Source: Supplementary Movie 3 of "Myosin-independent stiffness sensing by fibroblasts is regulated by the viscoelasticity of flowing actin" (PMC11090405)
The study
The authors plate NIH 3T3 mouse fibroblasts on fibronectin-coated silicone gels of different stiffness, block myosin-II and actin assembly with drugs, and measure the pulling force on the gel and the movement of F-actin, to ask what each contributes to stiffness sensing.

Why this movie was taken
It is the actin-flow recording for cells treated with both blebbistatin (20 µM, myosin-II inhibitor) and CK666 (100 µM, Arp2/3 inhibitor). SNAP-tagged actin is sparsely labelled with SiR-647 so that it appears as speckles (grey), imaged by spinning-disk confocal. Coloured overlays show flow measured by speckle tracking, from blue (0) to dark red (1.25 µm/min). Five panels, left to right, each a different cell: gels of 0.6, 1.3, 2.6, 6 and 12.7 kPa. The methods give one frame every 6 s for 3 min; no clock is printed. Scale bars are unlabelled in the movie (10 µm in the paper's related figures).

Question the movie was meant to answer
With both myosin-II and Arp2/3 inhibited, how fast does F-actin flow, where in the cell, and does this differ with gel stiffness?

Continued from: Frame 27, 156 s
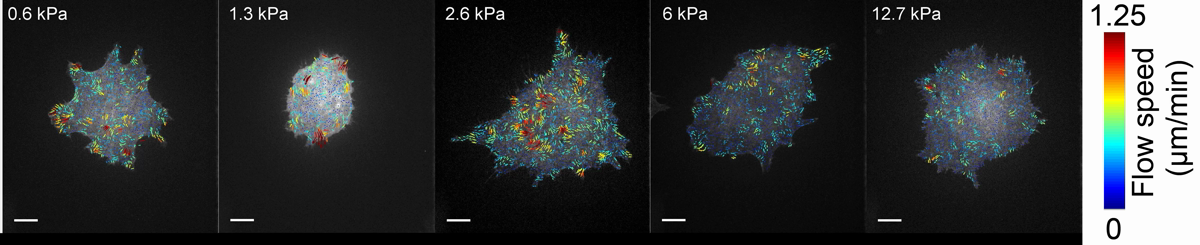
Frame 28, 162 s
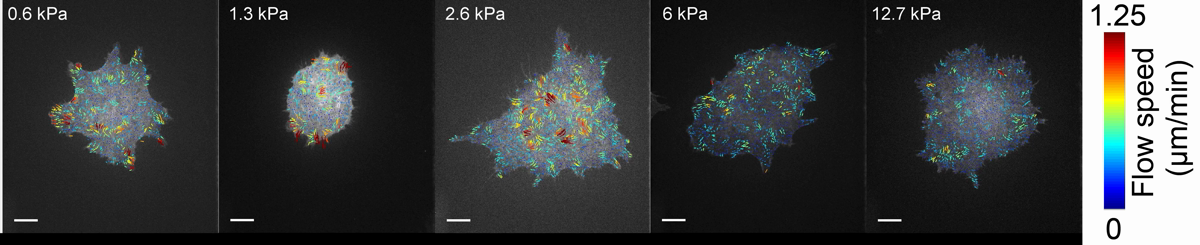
The 2.6 kPa fibroblast's connected tract of mobile F-actin now breaks up, concentrating the fast motion into a few interior sites as the motion between them thins. The upper-interior patch and two central sites hold their places from 156 s and reach the top of the scale, and the area just below one of them joins it. A neighbouring site slows. Vectors become more parallel within each patch but differ between patches, so small network pieces may be moving as units without a shared inward pull. Because the background brightens again, the thinning between sites may partly reflect poorer speckle detection.

At this cell's edge, actin slows at the pointed protrusion's base, undoing the acceleration seen at 156 s, and quickens at a lower corner and along one flank of the upper protrusion, while thin spikes persist.

At 0.6 kPa, fast flow strengthens in the lower side protrusion and near a lower tip. At 1.3 kPa, it spreads along the lower end, while one upper patch remains; some of these vectors reach past the visible edge, so part of this motion may be false matches. Actin at 6 kPa quiets further, including at the upper protrusion, and 12.7 kPa stays mostly slow.

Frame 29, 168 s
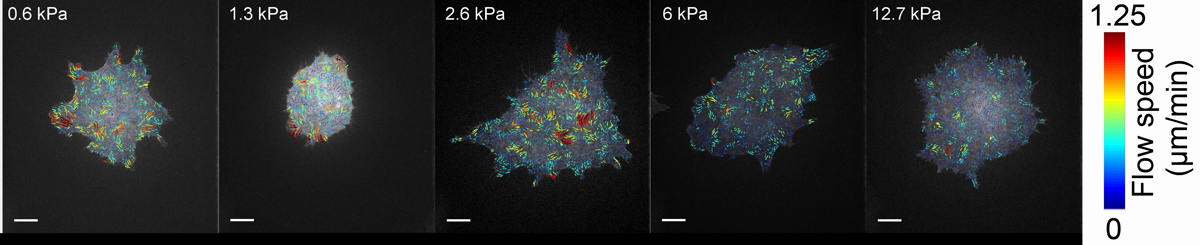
The 2.6 kPa fibroblast shifts its fastest interior F-actin motion from the upper interior to the flank opposite the pointed protrusion. The strong upper patch collapses within 6 s, leaving only small fast spots above it, while a moderately fast flank site grows in place to the top of the scale, with steep vectors roughly parallel inside it. The two adjoining central sites persist, though vectors in one rotate. Separate network patches probably loosen and settle independently; a single inward pull would not produce this. The growth coincides with a darker background, so better speckle detection may contribute.

At this cell's upper protrusion, fast actin persists along one flank and extends along the edge, which fits local sliding there, though one step cannot exclude a mismatch.

At 0.6 kPa, the lower side protrusion stays fast while the bottom tips ease, and fast patches also lie well inside the cell. At 1.3 kPa, fast flow holds along the lower end while the upper patch shrinks. Actin at the 6 kPa upper protrusion recovers to moderate speed; 12.7 kPa stays mostly slow.

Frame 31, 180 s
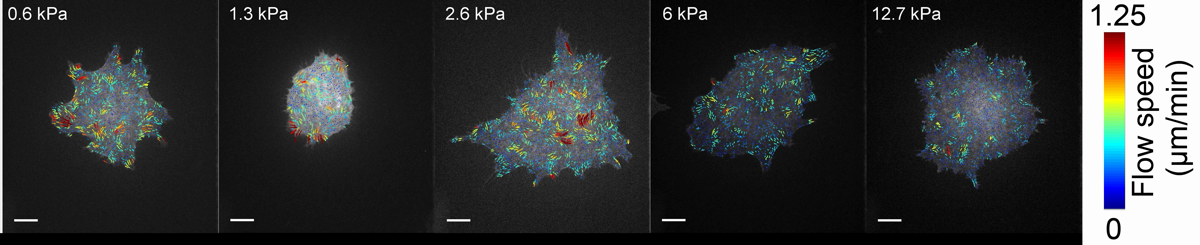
The fibroblasts show no resolvable change in F-actin flow over these last 12 s: the speed vectors are the same in all five cells. This does not show that flow has become steady. The maps also repeated at the start, so each probably pools about four neighbouring frames and is simply carried over where the recording runs out. Only sites that stay fast for longer than about 18 s are therefore safely persistent. A long thin spike at the 2.6 kPa cell's lower corner looks clearer, but the whole panel brightens, so growth cannot be inferred.

The soft-gel edges have not stayed still across the recording. The 1.3 kPa veil has receded by about 3 µm and the upper 0.6 kPa tip by 1-2 µm, while the 1.3 kPa lower lobe advanced 2-3 µm before easing back; the sampled 12.7 kPa edges moved by no more than about 0.6 µm. Flow and assembly are thus visibly out of balance at soft-gel edges.

Overall, F-actin still moves with both inhibitors present: fastest at edges on 0.6 and 1.3 kPa, with fast motion spreading into their interiors later, in disordered interior patches at 2.6 kPa, and mostly slowly on 6 and 12.7 kPa. Residual assembly and weaker adhesion grip on soft gel could explain the fast edges, but one cell per stiffness cannot establish a stiffness trend.

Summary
Fibroblast F-actin normally flows inward because assembly pushes it off the edge membrane and myosin-II pulls it, while integrin adhesions grip it and pass force to the gel. With myosin-II and Arp2/3 both inhibited, the network still moved throughout the 3 min. At 0.6 and 1.3 kPa, actin moved fastest at protrusions and edge patches, often near the top of the scale. These sites rose and fell separately; at 0.6 kPa the lower side protrusion was fast for most of 0–72 s, slower around 78–102 s and fast again at 138–180 s. These soft-gel edges also moved: the 1.3 kPa upper veil receded about 3 µm while a lower lobe advanced 2–3 µm, and one 0.6 kPa tip receded 1–2 µm, whereas the 12.7 kPa outline barely changed. The 2.6 kPa cell moved actin fastest in interior patches with mixed directions, including a ring of radial vectors at 48 s and a tract that joined at 156 s and broke up by 162 s. Actin at 6 and 12.7 kPa was mostly slow, with local bursts such as the 6 kPa upper protrusion at 144 s and flank at 150 s. Residual assembly, probably formin-driven, membrane tension and changing adhesion grip could explain the edge flow; none was measured. In other 3T3 cells, blebbistatin alone barely slows lamellipodial retrograde movement (PMC5299216).

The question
The movie answers this partly. It shows that flow persists: most actin moves at well under half of 1.25 µm/min, with local sites at or near that limit, where the scale may saturate. Vectors at 0.6 µm/min or more cover about 8, 9, 2, 1 and 1% of the edge zone from 0.6 to 12.7 kPa, and about 4, 3, 12, 2 and 1% of the interior. Fast flow is thus at edges on soft gel, in the interior at 2.6 kPa (with its upper protrusion tip an exception at 102–120 s), and scarce on stiff gel. On the two softest gels the fast interior share rises from about 1% to 5–7% during the movie, perhaps partly through bleaching and poorer tracking. With one cell per stiffness and no untreated cells here, neither a stiffness trend nor the drugs' effect can be established.

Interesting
1. Protrusions of one cell change flow independently, as in the 0.6 kPa side protrusions at 138–144 s, and at 1.3 kPa one end recedes while a corner advances. Each may have its own assembly and adhesion balance. Confidence is moderate; imaging paxillin with actin speckles and testing a formin inhibitor such as SMIFH2 (which also inhibits myosins, PMC8121067), alongside formin knockdown, would test this.

2. At 2.6 kPa, interior patches recur in similar places while their directions change (90–114 s). They could be loosely coupled network pieces, perhaps jostled by organelles or partly driven by residual myosin. Confidence is low: each map probably pools about four frames, the patterns show no memory beyond about 18 s, and a few vectors elsewhere fall outside the cells. Retracking independent windows and fixed-cell controls would expose mismatches; imaging organelles with actin could test jostling.

3. Thin spikes persist at 2.6 and 12.7 kPa. They could be bundles maintained without Arp2/3 by formins or Ena/VASP, or retraction fibres; Arp3-depleted fibroblasts form many filopodia through FMNL formins (PMC7882613). I am confident that they persist but not of their identity; fascin, FMNL2/3, mDia2 and VASP labelling, plus recordings spanning drug addition, would help.

